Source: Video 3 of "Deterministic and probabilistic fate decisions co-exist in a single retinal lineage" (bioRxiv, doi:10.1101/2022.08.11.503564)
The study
The authors use long-term light-sheet imaging of living zebrafish embryos to follow single neurogenic progenitors that express the transcription factor Atoh7, and identify their daughter cells by migration, shape and final position. They do this in controls and after morpholino knockdown of fate genes.

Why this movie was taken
It shows divisions in embryos in which both Atoh7 and Ptf1a are knocked down. Atoh7 is needed for retinal ganglion cells, Ptf1a for amacrine and horizontal cells. Grey is ath5:GFP-CAAX, a mosaic membrane label driven by the Atoh7 promoter; the morpholino does not block this reporter. Coloured dots were added by the authors to mark the followed cells, with colour coding their assigned identity. The movie has two parts, one division each, apparently shown one after the other; the clock (min) probably restarts for the second part. Stacks were taken every 5 min at 28.5 °C. Scale bar 10 µm.

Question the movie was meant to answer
When Atoh7 and Ptf1a are both knocked down, how do the two daughters of a dividing progenitor move, what shapes do they take and where do they settle?

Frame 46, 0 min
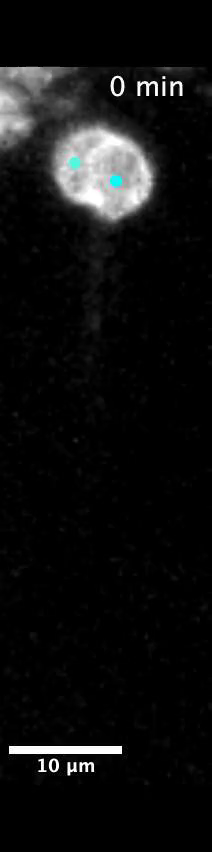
The developing retina is a pseudostratified epithelium whose progenitors span from the apical surface, beside the pigment epithelium, to the basal surface near the lens. Their nuclei move apically to divide, and the neurons born there migrate to particular layers. In normal zebrafish retina, an Atoh7-expressing progenitor often yields one ganglion cell, which translocates basally, and a sister with another fate, such as a photoreceptor precursor. Ptf1a directs other postmitotic cells to become amacrine or horizontal cells. With both factors knocked down, these routes should be largely closed, so the question is whether the daughters still separate and which of the remaining identities they take. The authors label this first division symmetric, with two photoreceptor precursors.

Here the progenitor has just divided, or is finishing cytokinesis: the Atoh7-promoter membrane reporter outlines two rounded, closely apposed cells, together about 9 µm across, with a bright membrane partition between them. A faint, thin process trails from the pair, probably the basal process kept through mitosis, which would put the apical side at the opposite end. Which daughter inherits it is unclear. The reporter shows that the promoter was active in this lineage despite the knockdown, but not that Atoh7 protein is present. Neither daughter yet shows a neuronal shape, and the authors' label reflects identities assigned from later behaviour.

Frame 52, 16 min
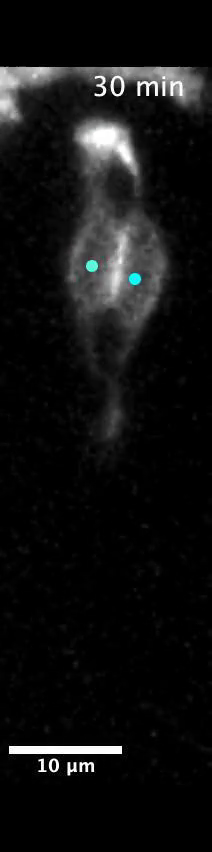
Both newborn daughters are moving basally, in sequence rather than apart: by the movie's clock (30 min), each soma has travelled about 9 µm from the division site. The first to go moved fastest until about 20 min, opening a gap of 4–5 µm; it then slowed, and its sister, which set off mainly after 15 min, caught up. They now lie side by side with a bright shared membrane contact.

The two have elongated from mitotic spheres into spindle shapes, trailing processes to a bright membrane-rich apical end. They thus appear to be translocating their somata while staying apically attached. The dark gap between these processes may hold an unlabelled neighbour. Basally, they taper into a thin process with a brighter tip; which cell owns it is unresolved.

Early basal movement thus persists despite the double knockdown, but does not reveal fate: in zebrafish, ganglion cells and photoreceptor precursors both begin this way, the latter returning apically later.

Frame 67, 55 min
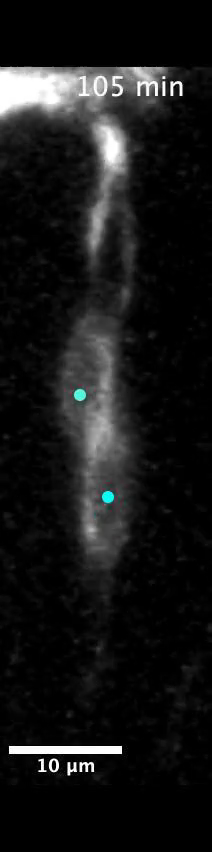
Both daughters have made a second, larger basal move, again in turn. The leading soma first crept about 5–6 µm deeper between 30 and 65 min on the movie's clock, while its sister gained only about 2 µm. The leader then moved about 8 µm basally by 80 min, and its sister followed, mainly by about 7 µm between 80 and 95 min. They now lie one behind the other, about 9 µm apart and roughly 32 and 22 µm from the apical end, still touching along a bright membrane contact. The follower's slight apical shift since 95 min is too small to call a reversal.

The basal process reached deep before the somata moved fast: its brighter tip advanced some 25 µm between 30 and 55 min, by regrowth or by reporter filling an inherited process. Two thin apical processes still converge on the bright apical end, so neither cell has visibly detached. In migrating zebrafish ganglion cells, stabilised microtubules in the apical process support such basal translocation (PMC5767219); that probably applies here.

The photoreceptor label cannot be read from the cells at this stage, since a bipolar precursor could look the same; settling or apical return will discriminate better.

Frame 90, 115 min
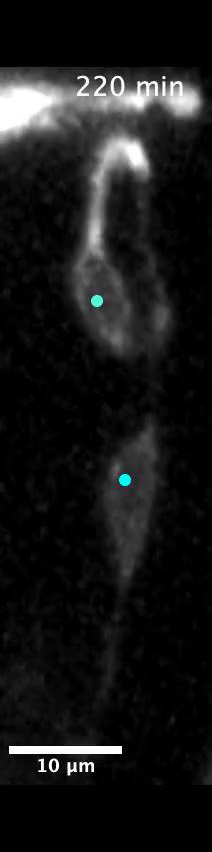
The sisters are now behaving differently. The follower has reversed and is returning apically, while the leader has mostly held its depth. After about 125 min on the movie's clock, the follower climbed unevenly by some 9 µm, with faster spells before 145 and 180 min, and now sits about 14 µm from the apical end. The leader dropped about 3 µm by 125 min and then hovered. Its 4 µm apical shift since 200 min could start its own return, but needs confirmation. Their somata have lost broad contact and lie about 16 µm apart.

The follower's bright apical process remains, and the leader's faint one appears to run up past it. The deep basal process now clearly belongs to the leader; the follower's basal end has rounded.

In normal zebrafish retina, photoreceptor precursors return this way, driven by actomyosin, so the follower may be one, though bipolar precursors can also move in both directions. The arching apical ends may be bending around an unlabelled neighbour.

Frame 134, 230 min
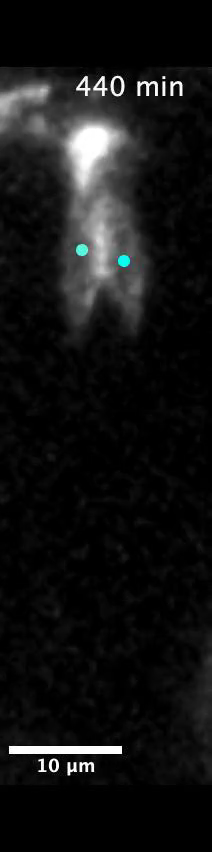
The leader has now made its own apical return, so both sisters have moved in both directions. It first slipped back slightly, so its earlier 4 µm shift was not yet the sustained return. It then climbed about 9 µm between 255 and 295 min on the movie's clock, paused until about 365 min, and rose another 11 µm by 440 min. The follower first climbed a further 4–5 µm by 270 min and held there. Between 335 and 355 min it dropped 7–8 µm back basally, almost to its sister's depth, and it regained most of this by 380 min. They now lie side by side, about 10 µm from the apical end, along a bright shared contact.

The leader's basal process shortened unevenly and is no longer visible at depth; both cells end in short basal tips. Their apical processes converge on a compact, membrane-rich apical end.

This resembles two photoreceptor precursors, which in normal retina probably clear the apical zone before returning. A bipolar precursor could also move this way, so identity needs final shape. Neither soma has rounded for mitosis. A later apical division would still fit, because zebrafish cone precursors divide once more at the apical surface (PMC5767219).

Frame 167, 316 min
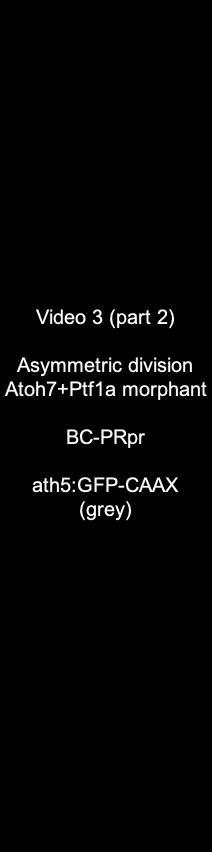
The first pair completed its apical return and stayed near the apical surface, so the double knockdown did not lock these sisters into a basal position. Between 440 and 525 min on the movie's clock they rose about 5.5 and 7.5 µm, fastest after 465 min, reaching roughly 4 µm from the membrane-rich apical end. Their long apical processes shortened into a compact wedge, as expected if somata are drawn up toward a retained apical attachment. One sister then held there and broadened. The other slipped about 4 µm basally between 545 and 590 min, still doing so near the end of the clip, and drew out a tapered basal end.

Apical settling of both fits the authors' label of two photoreceptor precursors, although the late basal slip leaves that sister less certain from movement alone. Neither visibly rounded or divided. That does not argue against the label: cone precursors later divide apically (PMC5767219), and the clip may simply end too soon.

The movie now turns to a second division, which the authors call asymmetric: "BC-PRpr" probably means one bipolar cell and one photoreceptor precursor. That label does not apply to the first pair.

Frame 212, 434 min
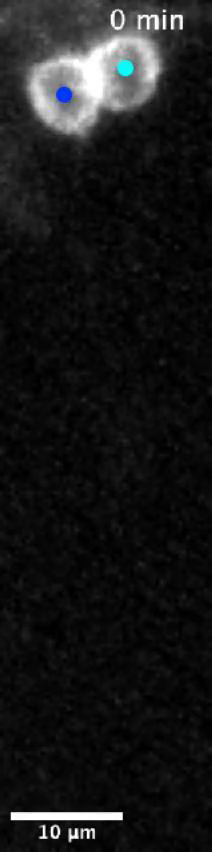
A second Atoh7-lineage progenitor has just divided at what is probably the apical surface, and the movie's clock restarts at 0 min. The membrane reporter outlines two rounded daughters, each about 6 µm across and still joined at a bright contact, as expected at or just after the end of cytokinesis. They lie mostly side by side, with one about 2.4 µm deeper, so the division was roughly in the plane of the epithelium with a slight tilt.

The "asymmetric" label refers to fate: the sisters are similar in size and shape, and neither looks like a bipolar cell or photoreceptor precursor yet. The tilt alone does not show that fate determinants were unequally inherited. The deeper sister has a small basal point, possibly the stump of an inherited basal process or a new protrusion, but no long process is visible. It may be too thin or faint to detect. Later separation and final depth should be more informative.

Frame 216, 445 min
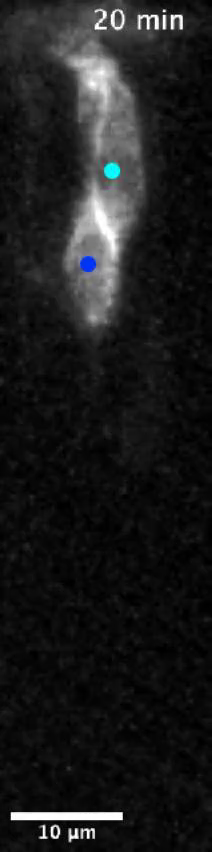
Both newborn sisters have left the division site basally, the initially deeper one well ahead, so early basal translocation again persists despite the double knockdown. Over 20 min the leader's soma travelled about 15 µm and its sister's about 9 µm. The leader advanced slowly for 10 min, then moved about 7 µm by 15 min, opening a gap of 8–9 µm; the follower then sped up, and the gap held.

The round daughters have elongated, and their bright shared contact stretched as they slid past each other. Membrane still links them to the apical end, the leader apparently by a narrowing process beside its sister, consistent with translocation while attached.

By 5 min a bright-tipped basal process extended about 8 µm from the leader, so the earlier basal point was probably its start or inherited stump. That basal end became irregular, put out a side protrusion by 15 min, then smoothed, perhaps as the soma advanced into it. Leading does not yet reveal fate: the first pair also moved in sequence.

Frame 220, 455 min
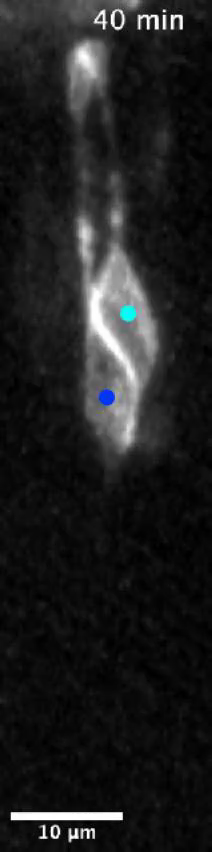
Both sisters continue basally as a pair, each advancing about 12 µm in 20 min by the movie's clock, to roughly 30 and 22 µm from the apical end. The first pair took until about 100 min, with a long pause, to reach similar depths. The follower moved fastest before 25 min and after 35 min. The leader surged until 30 min and then hesitated, widening the gap only briefly; a small shift of the apical end at 30 min probably exaggerates this.

Behind the spindle-shaped somata, the apical cytoplasm has narrowed into two thin, beaded processes that converge on a shared bright apical end. This supports translocation with both cells still attached; the beads may be membrane or cytoplasm left behind. The shared contact has lengthened into a sinuous line, its brightness partly reflecting two labelled membranes. The leader shows only a short, faint basal process, so neither soma visibly follows a long one. Fate remains unresolved.

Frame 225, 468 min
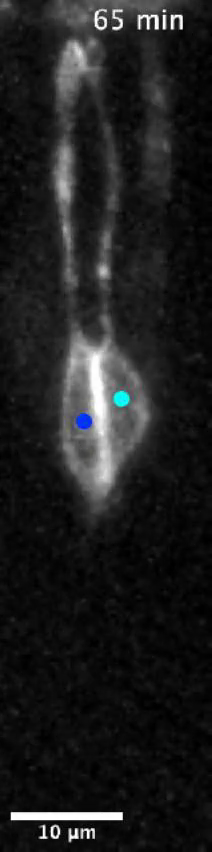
The follower has caught up with its sister, so the pair has regrouped at depth instead of separating. Between 40 and 65 min on the movie's clock the follower moved about 7.5 µm basally, fastest from 45 to 55 min. The leader gained about 3 µm by 55 min and then stalled; its roughly 1 µm backward shift is too small to call a return. The somata now lie side by side, about 31–33 µm from the apical end, and their sinuous contact has straightened along the apicobasal axis.

Both cells remain tethered apically by thin processes, lengthened mainly behind the follower. Their bright swellings shift along them and sometimes trail close behind the somata, so they are probably mobile membrane or cytoplasm rather than fixed remnants. The rounded gap where the processes meet the somata suggests an unlabelled neighbour between them.

No long basal process is clearly resolved; only a faint thread appears briefly around 45 min. The sisters' matching positions still give no clue to their different assigned fates.

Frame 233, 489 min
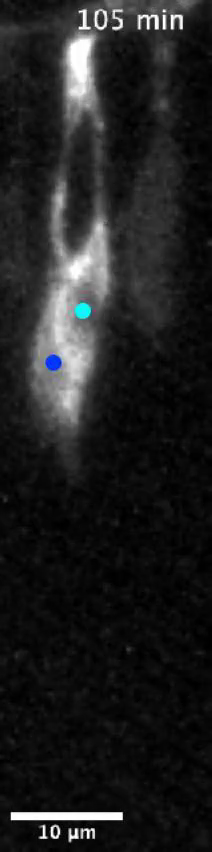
Both sisters have turned around and begun an apical return together, so their different assigned fates still do not give different routes. They first crept 2–4 µm deeper, reaching about 34–35 µm from the apical end by 80–85 min on the movie's clock. After 90 min both reversed, slowly until 100 min and then fast: in the last 5 min the more apical sister rose about 7 µm and the other about 4 µm. They now lie roughly 23 and 28 µm from the apical end.

The apical processes shortened and the apical end became thicker and brighter, as expected if somata are drawn toward a retained attachment; in normal photoreceptor precursors actomyosin drives this return. One process had kinked at 80–85 min and then straightened, perhaps from slack or from pressure by the faintly labelled neighbour. The basal ends rose with the somata, leaving only a faint tail.

The first pair returned one after the other. Here the near-simultaneous start could reflect shared timing, adhesion or neighbour pressure.

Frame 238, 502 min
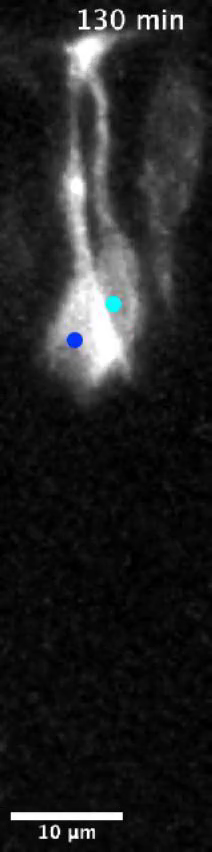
The joint apical return has stalled: the sisters now jostle in place at mid-depth, so the fast rise just before did not become a sustained climb. The more apical sister rose about 3 µm by 110 min on the movie's clock, fell back about 5 µm by 125 min, then regained 3 µm. The other rose about 4 µm by 120 min and slipped back slightly. They now lie roughly 23 and 26 µm from the apical end.

The apical thickening noted earlier was transient: it has thinned to a small, broad foot with two long processes, as if cytoplasm drained back toward the somata. Swellings still appear along these processes, supporting mobile contents. Basally, the faint tail has withdrawn and the somata have compacted, with short, ragged tips.

The shared contact has become broad and very bright and changed its tilt, suggesting overlapping membranes as the sisters shift around each other. Pausing together, both apically attached, they still show no fate-specific difference.

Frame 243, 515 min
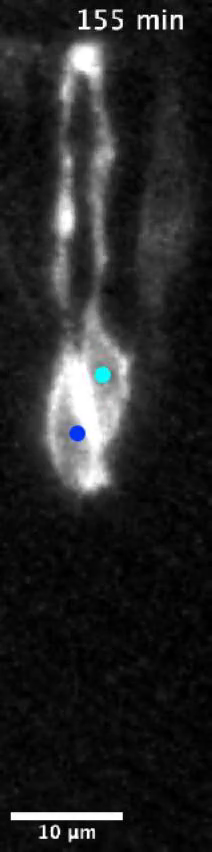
Both sisters have gone basal again, so the joint climb after 90 min on the movie's clock was an excursion rather than the lasting apical return I called it earlier. They moved in turn: the deeper sister slid about 4 µm by 140 min while the other held, opening the gap from about 3 to 8 µm. The more apical sister then followed by about 7 µm, and both moved quickly in the last 5 min. They now lie roughly 28 and 34 µm from the apical end, the deeper one back near its earlier maximum.

Their apical processes lengthened and thinned. A swelling remained in the more apical sister's process as its soma dropped, then flattened, probably cytoplasm left behind. The deeper sister's process fades just above its soma at 155 min; it may be very thin or out of focus, so detachment is not shown.

Short basal tips came and went without forming a lasting process. Repeated reversals suit bipolar or photoreceptor precursors, so fate remains open.

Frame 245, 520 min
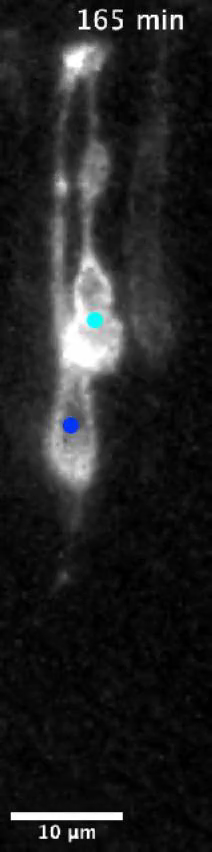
The sisters are beginning to part: the more apical one has reversed and is climbing, while the deeper one stays near its maximum depth. The climber rose about 1 µm by 160 min on the movie's clock, then about 4 µm in the next 5 min. Its sister dipped and recovered by only 1–2 µm, so the depth gap widened from about 5 to 9 µm and their long side-by-side contact shrank to an end-to-end overlap.

The climber's soma now has a narrow apical bulge above a wide, very bright basal part, as if its contents were squeezing forward. Actomyosin contraction could do this, but overlapping sister membranes may add to the brightness. Swellings still shift along its apical process.

The deeper sister's apical process is traceable past the climber again, so its earlier fading was not detachment. Basally it has a faint, bright-tipped process about 8 µm long, reaching deeper than its soma had, so probably new growth. This asymmetry fits one photoreceptor and one bipolar precursor, but earlier reversals urge caution.

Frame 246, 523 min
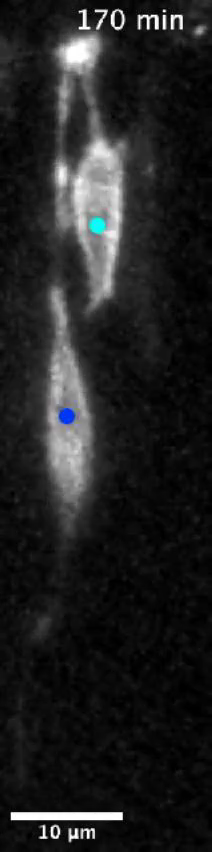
The sisters have now clearly separated: the climber shot about 8.5 µm apically in 5 min, the fastest move of this pair so far, to roughly 15 µm from the apical end, while its sister stayed about 32 µm deep. The depth gap nearly doubled to about 17 µm, and their somata no longer touch.

The climber's constricted, very bright body has become a smooth spindle that occupies the place of the former swelling in its apical process, with a tapered basal end trailing toward its sister. This fits its contents being squeezed forward, probably by rear actomyosin contraction. The loss of extreme brightness as the cells parted suggests overlapping membranes contributed too.

The deeper sister has slimmed into a spindle with an apical and a basal process. Its basal process tip lies about 4 µm deeper, with a possible fainter thread beyond. Its apical process shows a gap just above the soma; earlier fading recovered, so detachment is not established. The divergence strengthens the photoreceptor-plus-bipolar reading, but neither cell has visibly settled.

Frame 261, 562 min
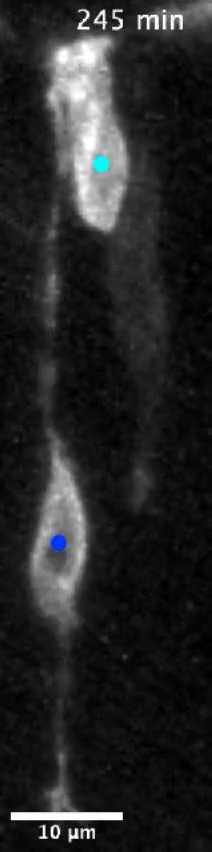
The sisters now occupy clearly different depths, about 34 µm apart. The deeper one moved basally in bursts, not in a steady glide: it gained about 5 µm at once, paused until 190 min on the movie's clock, jumped another 7 µm in 5 min, and bottomed out near 48 µm from the apical end at 210–215 min. It then slipped back unevenly to about 44 µm. Its earlier depth near 32 µm was therefore a pause.

This cell remains bipolar in shape. Its thin, beaded apical process again reaches the apical end, so the earlier gap was not detachment. Its basal process persisted through the descent but changed constantly: bulb-tipped at 175 min, a stub at 180 min, long and tapered at 185 min, beaded at 190 min, and later with a swollen tip and a side branch. This resembles an exploring axon. With the soma at depth it favours a bipolar precursor, though no synapse is shown.

The other sister briefly trailed a bulb-tipped basal tail about 5 µm long at 175 min, which was gone by 185 min. It held until 200 min, dipped about 4 µm by 205 min, then climbed about 8 µm to roughly 10 µm from the apical end. Its apical process shortened into a broad, bright column and its basal end rounded without a process, supporting a photoreceptor precursor. The faint tail beside it probably belongs to a dim neighbour.

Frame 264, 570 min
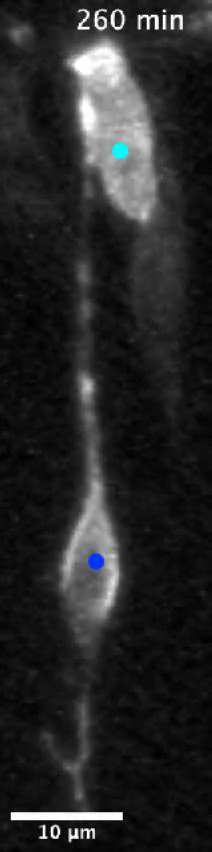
The two sisters now differ more in shape than in movement, as expected for cells settling at different depths. The deeper one held near 45 µm from the apical end while its basal process remodelled: swellings came and went along it, and by 260 min on the movie's clock it forked about 18 µm beyond the soma, with a side branch about 4 µm long curving back apically. Such exploratory branching suits a bipolar precursor building its axon, although the branch may not last and no synapse is shown. Its apical process still reaches the apical end. One swelling stayed in place and brightened, so not all of these swellings are mobile.

The other sister rose only about 1 µm. Its soma and apical column merged into one smooth columnar body about 5 µm wide, still without a basal process, strengthening the photoreceptor reading. The reporter became concentrated in a bright apical cap, perhaps from membrane accumulation or overlap of the sisters' endings; this does not establish an outer segment.

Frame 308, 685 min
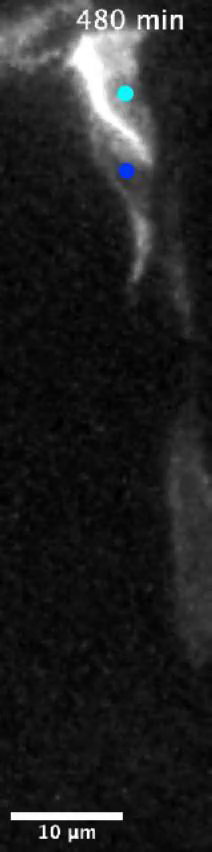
The deeper sister has made a long apical return, so its position near 45 µm was another stop and not settlement, as I had suggested. Its soma rose about 12 µm by 295 min on the movie's clock, 9 µm of it between 280 and 285 min, then 9 and 7 µm more by 335 and 370 min. On meeting its sister it lost ground, sliding about 6 µm basally by 390 min, then climbed 11 µm by 410 min and wedged in beneath her. It now sits about 12 µm from the apical end. She dipped 1–2 µm, then rose about 6 µm after 370 min and shortened under the apical surface.

The side branch had gone by 270 min, but the basal process outlasted most of the climb. Its tip stayed deep while the soma rose, so the process reached 35–38 µm, ending in a splayed, bright tip at 345 min. The tip then withdrew some 15 µm by 365 min, flared again at 390 min, and kept the process about 20–25 µm long until about 460 min. By 480 min only some 10 µm remained. The flaring tip resembles a growth cone, though the final shortening leaves the axon reading open. Actomyosin could drive this ascent, as in photoreceptor precursors, but is not shown.

A broad, oblique contact brightened strongly by 405 min, probably from overlapping membranes. The stacked arrangement fits a bipolar precursor beneath a photoreceptor precursor, but the return alone would also fit two photoreceptor precursors.

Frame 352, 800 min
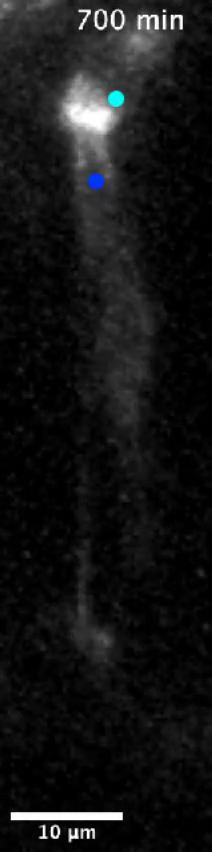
The two sisters now look like a photoreceptor precursor above a bipolar neuron, so the pair separated by fate even though both ended near the apical surface. The deeper sister's soma stayed beneath the other but not at a fixed distance: it drew within about 2–4 µm of her depth near 490 and 535 min on the movie's clock, then mostly lay 7–9 µm below from 580 min. Her basal process had already begun to lengthen again, to about 18 µm at 520 min and 25 µm at 535 min. It could then barely be traced until a faint patch appeared some 30 µm below her soma at about 560 min and again, more clearly, at 590 min. By 625 min a thin process ran about 44 µm below her soma and ended in a side-spreading terminal roughly 8 µm wide.

The ending became slender by 665 min and a compact bulb at about 41 µm by 700 min, so it is still remodelling. This is probably an axon re-extended into the future inner plexiform layer. It strengthens the bipolar reading, though synapses are not shown and the shaft is partly obscured by the dim neighbour.

The upper sister stayed apical without a long process and became compact. The long oblique contact shortened into a bright, nearly transverse border, as expected for cells stacking into adjacent layers.

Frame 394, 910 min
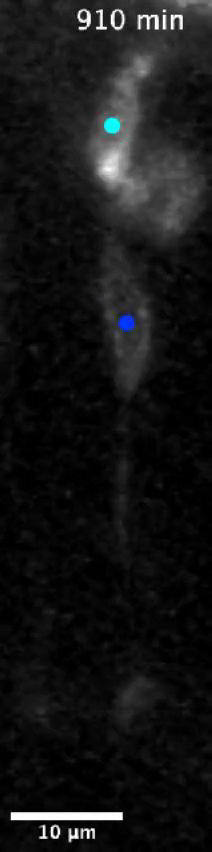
The sisters are now settling into separate layers, with the bipolar neuron's soma moving basally away from the photoreceptor precursor. It dropped about 9 µm by 755 min on the movie's clock, eased back slightly and held. It then rose about 5 µm by 820 min and fell back by 830 min, as the dim neighbour's soma squeezed apically past it, so the neighbour may have displaced it. It sank another 5 µm by 870 min, widening the gap from about 7 to 18 µm. Its place near the apical surface was therefore another stop, not its end position as I wrote.

Its soma is now a spindle with a short apical extension, and at 840 min a thin axon could be traced from it to a bulb. The ending now lies about 34 µm below the soma and keeps changing shape, so it is probably an immature terminal.

The photoreceptor precursor stretched obliquely, with a paler apical soma and a bright, irregular basal foot above her sister. This is probably the future outer plexiform layer, although no synapse is shown.

The dim neighbour retracted its basal process, its bright tip rising some 15 µm between 820 and 830 min, and rounded to about 7–8 µm by 840 min, then shifted apically. This could be mitotic rounding, but no division is visible.

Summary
Retinal progenitors divide apically, and each daughter moves its soma between the apical and basal surfaces before settling in a layer. Here Atoh7-promoter membrane GFP outlines two sister pairs with Atoh7 and Ptf1a knocked down.

In the first pair, both daughters moved basally in turn to about 22–32 µm by 100 min. One returned from about 125 min, with a 7–8 µm setback at 335–355 min, the other from 255 min, and both were within roughly 4 µm of the apical end by 525 min.

In the second pair (clock restarted), both sisters reached about 31–35 µm by 65–85 min, made a brief joint climb, then went basal again. They parted from 160 min. The photoreceptor-like sister climbed rapidly by 170 min and, after a small dip, became a columnar apical cell. The other reached about 48 µm by 210 min with a branching basal process, returned from about 280 min, slid back once, and lay beneath her sister by 405–410 min. Her basal process outlasted most of this climb and shrank to about 10 µm by 480 min. It then lengthened again, to 25 µm by 535 min and 44 µm with a broad ending by 625 min. Her soma descended after 700 min, consistent with a bipolar neuron.

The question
Partly answered. The daughters still move in both directions while visibly linked to the apical end, and settle as photoreceptor-like or bipolar-like cells. In the first pair both returned apically and neither kept a long basal process, which fits the authors' label of two photoreceptor precursors, although one sister was slipping basally when the clip ended. The second pair, labelled bipolar cell plus photoreceptor precursor, diverged clearly: shared movement at 105 min, separation at 170 min, and at 910 min an apical cell with a bright foot above a spindle-shaped soma with a basal process and deep ending. In the study's control movie, the three divisions shown pair a photoreceptor precursor with a ganglion, horizontal or amacrine cell, so both pairings here differ from those examples. The control photoreceptor precursors also went basally first and were back near the apical surface by about 145–305 min, sooner than the first pair's roughly 500 min. So few cells, without fate markers, cannot show how often these outcomes occur or that the knockdown slows the return.

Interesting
1. The bipolar-like sister's basal process branched, stretched as her soma climbed, shrank by 480 min and re-extended by 625 min. Early outgrowth may be exploratory and precede final soma placement. I am confident of the sequence, less so that the first process was an axon, since an apical cell of undefined identity in the study's Prdm1a-knockdown movie also makes a changing basal process. Axon and presynaptic markers in more cells, including controls, would test this.

2. The second pair's sisters reversed together near 90 min, before their fates separated. Adhesion, shared timing or neighbour pressure could couple them. Late in the movie the bipolar soma shifted by 5 µm just as a dim neighbour squeezed past, so neighbours may move these cells. Confidence is low from one pair. Ablating one sister, disrupting cadherins, or comparing with unrelated neighbours would distinguish these.

3. The climber became constricted with a bright rear at 165 min, then jumped about 8.5 µm by 170 min; her sister made a similar 9 µm jump at 280–285 min. Rear actomyosin contraction could squeeze the soma apically, although membrane overlap contributed to the brightness. In mouse photoreceptors, rapid apical nuclear movements instead need dynein (PMC8356022). Confidence is moderate for the shape change, low for the mechanism. Faster imaging of myosin and nuclei, with acute inhibition of myosin or dynein in that cell, would separate them.

